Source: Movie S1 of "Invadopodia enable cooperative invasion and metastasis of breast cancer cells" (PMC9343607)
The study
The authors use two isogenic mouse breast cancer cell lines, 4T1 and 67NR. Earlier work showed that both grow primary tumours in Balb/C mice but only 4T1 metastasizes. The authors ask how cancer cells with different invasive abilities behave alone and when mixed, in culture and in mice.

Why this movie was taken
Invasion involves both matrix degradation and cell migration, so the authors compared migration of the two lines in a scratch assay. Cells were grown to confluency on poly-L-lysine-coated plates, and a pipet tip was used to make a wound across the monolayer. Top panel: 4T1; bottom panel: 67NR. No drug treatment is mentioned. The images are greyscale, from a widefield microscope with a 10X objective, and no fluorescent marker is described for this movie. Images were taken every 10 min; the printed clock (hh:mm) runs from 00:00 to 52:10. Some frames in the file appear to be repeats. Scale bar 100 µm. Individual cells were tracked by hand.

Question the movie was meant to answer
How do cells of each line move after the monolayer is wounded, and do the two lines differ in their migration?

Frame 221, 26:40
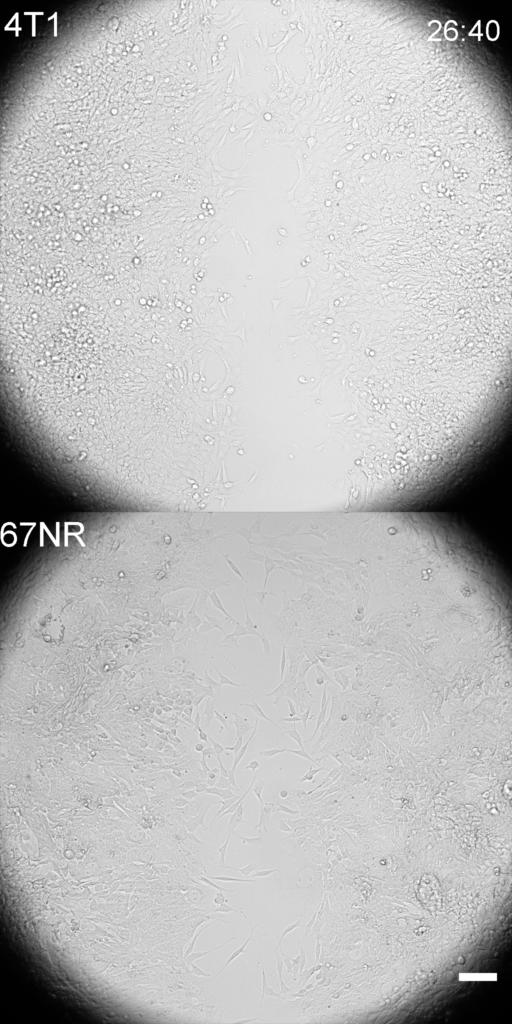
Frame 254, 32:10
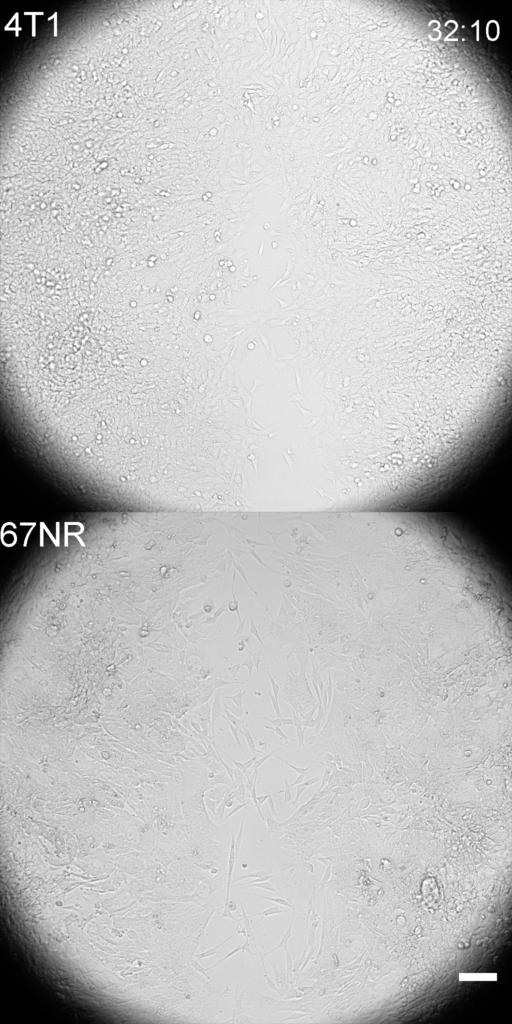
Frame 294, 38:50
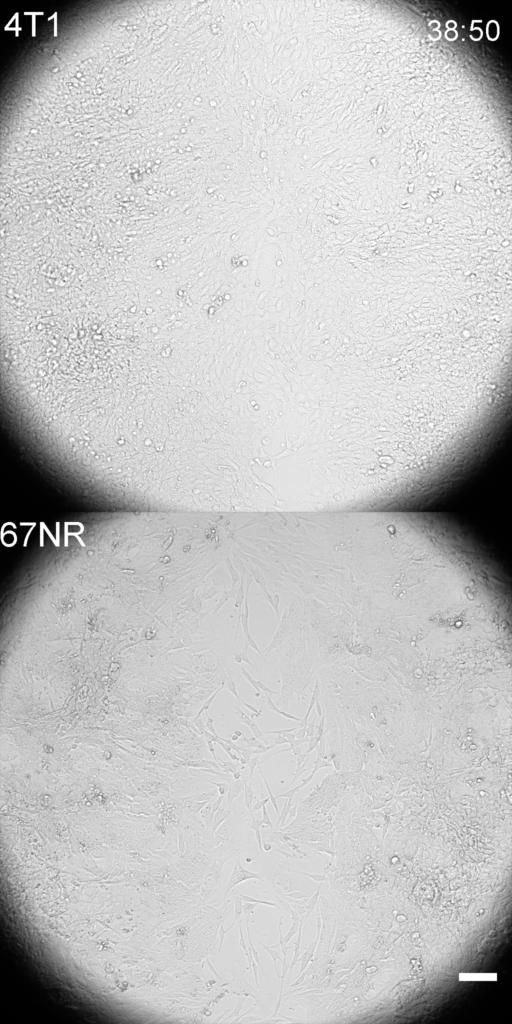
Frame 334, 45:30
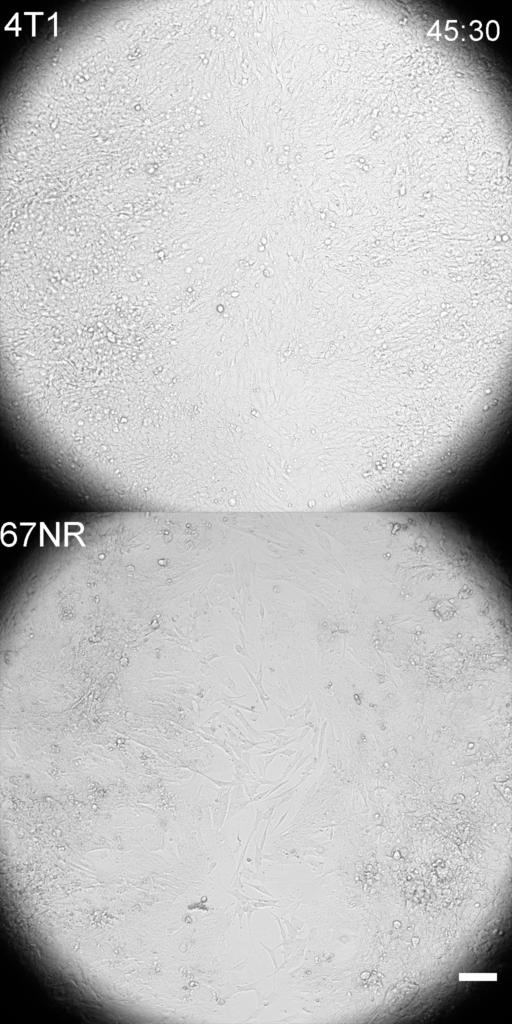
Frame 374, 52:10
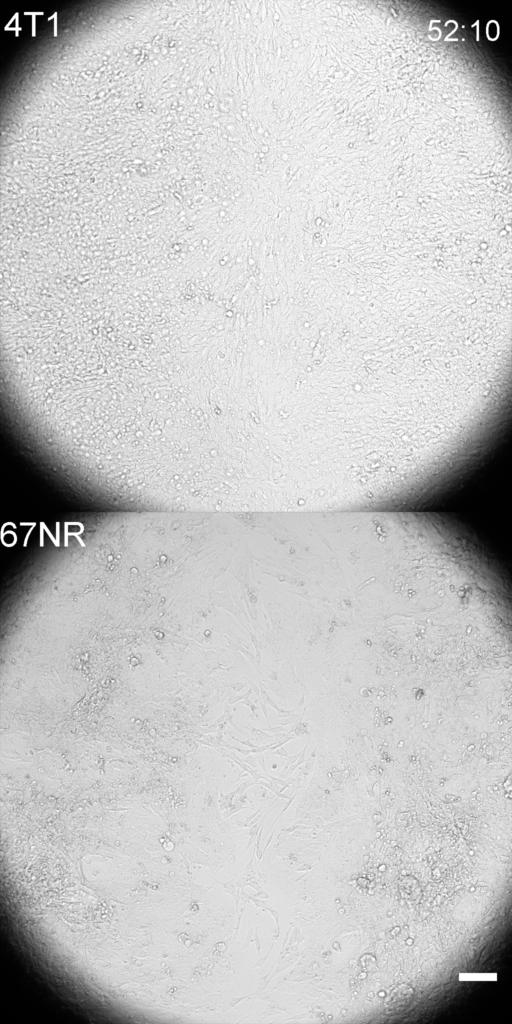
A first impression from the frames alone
Spindle cells lie in concentric arcs around the last bare pocket instead of pointing into it. From about 37 h to the end, elongated 67NR cells bend around the remaining mid-wound pocket, tangential to its rim, so the cells with free space point along it. The pocket shrinks only slowly. Arched spindles bordering bare areas were already present around 20-24 h. Established: elongated cells align like a nematic and follow boundaries. Inference: tangential order may directs motility along the rim and could itself stall closure, independent of low speed or adhesion.

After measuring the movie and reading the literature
Spindle cells skirt gaps; stalling is unproven
In one filmed scratch, long 67NR cancer cells touching a bare patch mostly lay along its edge (33 of 37 sightings late in the movie), but this did not predict how fast patches closed, and why closure slows remains unknown.

The idea that cells lying along the rim stall closure did not pass its test. Across 37 pocket-windows, rim alignment did not predict change in pocket size (rho 0.18, p=0.29), and a repeat with 36 windows agreed (rho 0.05, p=0.80). These come from about five pockets in one field, so a modest effect could be missed. My alternative, a general loss of speed, failed the same test (rho -0.08, p=0.65). Why closure slows is therefore open. Crowding is only a guess: detected mid-wound spindles did not increase late.

What is seen is narrower. In frames 284-374, 33 of 37 sightings of spindles touching a bare pocket lay within 30° of its rim and none pointed in; at a looser threshold 79 of 95 did, with 2 pointing in. A long body beside a hole must look partly parallel to its rim, so I compared each cell with itself turned to every permitted angle. An excess remained in 13 of 14 pocket-time blocks (18 of 22 looser). However, 21 of the 37 sightings border one lower pocket.

The arcs do not extend far. In the second row only 56 of 118 were near-parallel, and the excess is uncertain at the looser threshold. It is absent by 43-95 µm. Second-row alignment may grow late (p=0.075 and 0.003 at the two thresholds).

The contact-row effect is not a late feature: it is similar in frames 200-250 and present at the original wound edge. It is not particular to 67NR: 4T1 edges show comparable excess at frames 130-161, from few sightings. Nor is there one last pocket. The mid-wound one nearly filled, reopened and closed by frame 338, while a lower one plateaued for about 11 hours.

Tracked spindles move mainly along their own axis, and at the rim about 1.5 times more along it than across, early and late. Speed fell two- to threefold at the rim and beyond. One result favours the first reader: second-row net inward motion fell from 0.080 to 0.003 µm/min. Matching kept only 42-60% of rim spindles.

The source paper reports speed and persistence, not cell axes or pockets, in the parts opened. The nearest opened paper shows tangential migration at a 3D fibroblast wound, where it helps closure. What is left as new is one more instance, in one 2D scratch. Edge-following is seen; its cause, and any effect on closure, are untested by experiment.

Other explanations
1. Tangential order stalls closure (first reader): about 12%. For: along-rim motion exceeds radial motion; second-row net inward motion falls from 0.080±0.026 (n=41) to 0.003±0.007 µm/min (n=121) (same direction in a check, 0.036 to 0.001); second-row alignment rises late; lower pocket plateaus. Against: no relation between S and pocket change in either test; S at the rim falls rather than rises with time across windows (rho -0.34, p=0.04); gaps of similar S closed fast (upper 0.47, -2,617 µm²/h) or stalled (lower 0.58, +400 µm²/h). Contact-row inward drift did not detectably change (0.020±0.018, -0.011±0.016, 0.014±0.007). About five pockets with overlapping windows: low power.

2. Field-wide slowdown explains slow closure: plausible, about 40% as a contributor. For: speed falls about 2-3-fold at the rim and away from it, rho with time -0.73; area loss slows (median -758 to -55 µm²/h, p=0.02). Against: speed does not predict pocket change; in linear size the slowing is uncertain (-13.2 to -2.6 µm per 3 h, p=0.10; no trend, rho 0.06, p=0.70). Matching kept 42% of rim spindles early and 60% late, so speeds are biased.

3. Geometry alone: about 20%. For: empty circles in the detected spindle network, S 0.02 against -0.01±0.13. Against: excess over null at true pockets.

4. Segmentation bias, since cell edges define the rim: contributes; results depend on threshold, especially in the second row.

5. Actin cable: under 5%, untested.

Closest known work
Nearest: PMC4799373 (opened, passages). In 3D fibroblast microtissues, wound-edge cells migrate tangentially in both directions, distal cells move radially, without purse strings. Same: along-rim motion at a gap. Differs: 3D tissue, and tangential motion there helps closure by laying fibronectin. Left as new: only the same kind of edge-following in a 67NR scratch on a 2D surface.
PMC10372565 (opened, passages): fibroblast alignment, mainly steric interaction, speeds that decay quickly with density; ridged substrate, no gap.
PMC10019763 (opened, passages): myoblast sheets as active nematics with stationary defects; no bare pocket.
PMC11391819 (opened, passages): 67NR lacks E-cadherin and is mesenchymal; no rim orientation in passages read.
PMC13469578 (abstract only): nematic order and holes in MDCK.
PMC12527913 (abstract only): edge curvature and epithelial gap closure mode.

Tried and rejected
Plain angle-shuffle null (S 0.79-0.83 against about 0): unfair because shuffled cells may cross the hole; replaced by the exclusion null. Whole-pixel 10-min velocities: replaced by 30-min subpixel shifts; both show the slowdown and the loss of second-row inward drift. Empty-circle test: no excess, kept as evidence for geometry. A check: syntax error, no data. My earlier claims that slowdown is enough to explain slow closure, that direction bias did not change, and that 4T1 alignment is weaker were dropped after checks and rereading checks. Defect mapping not done: too few resolved cells.

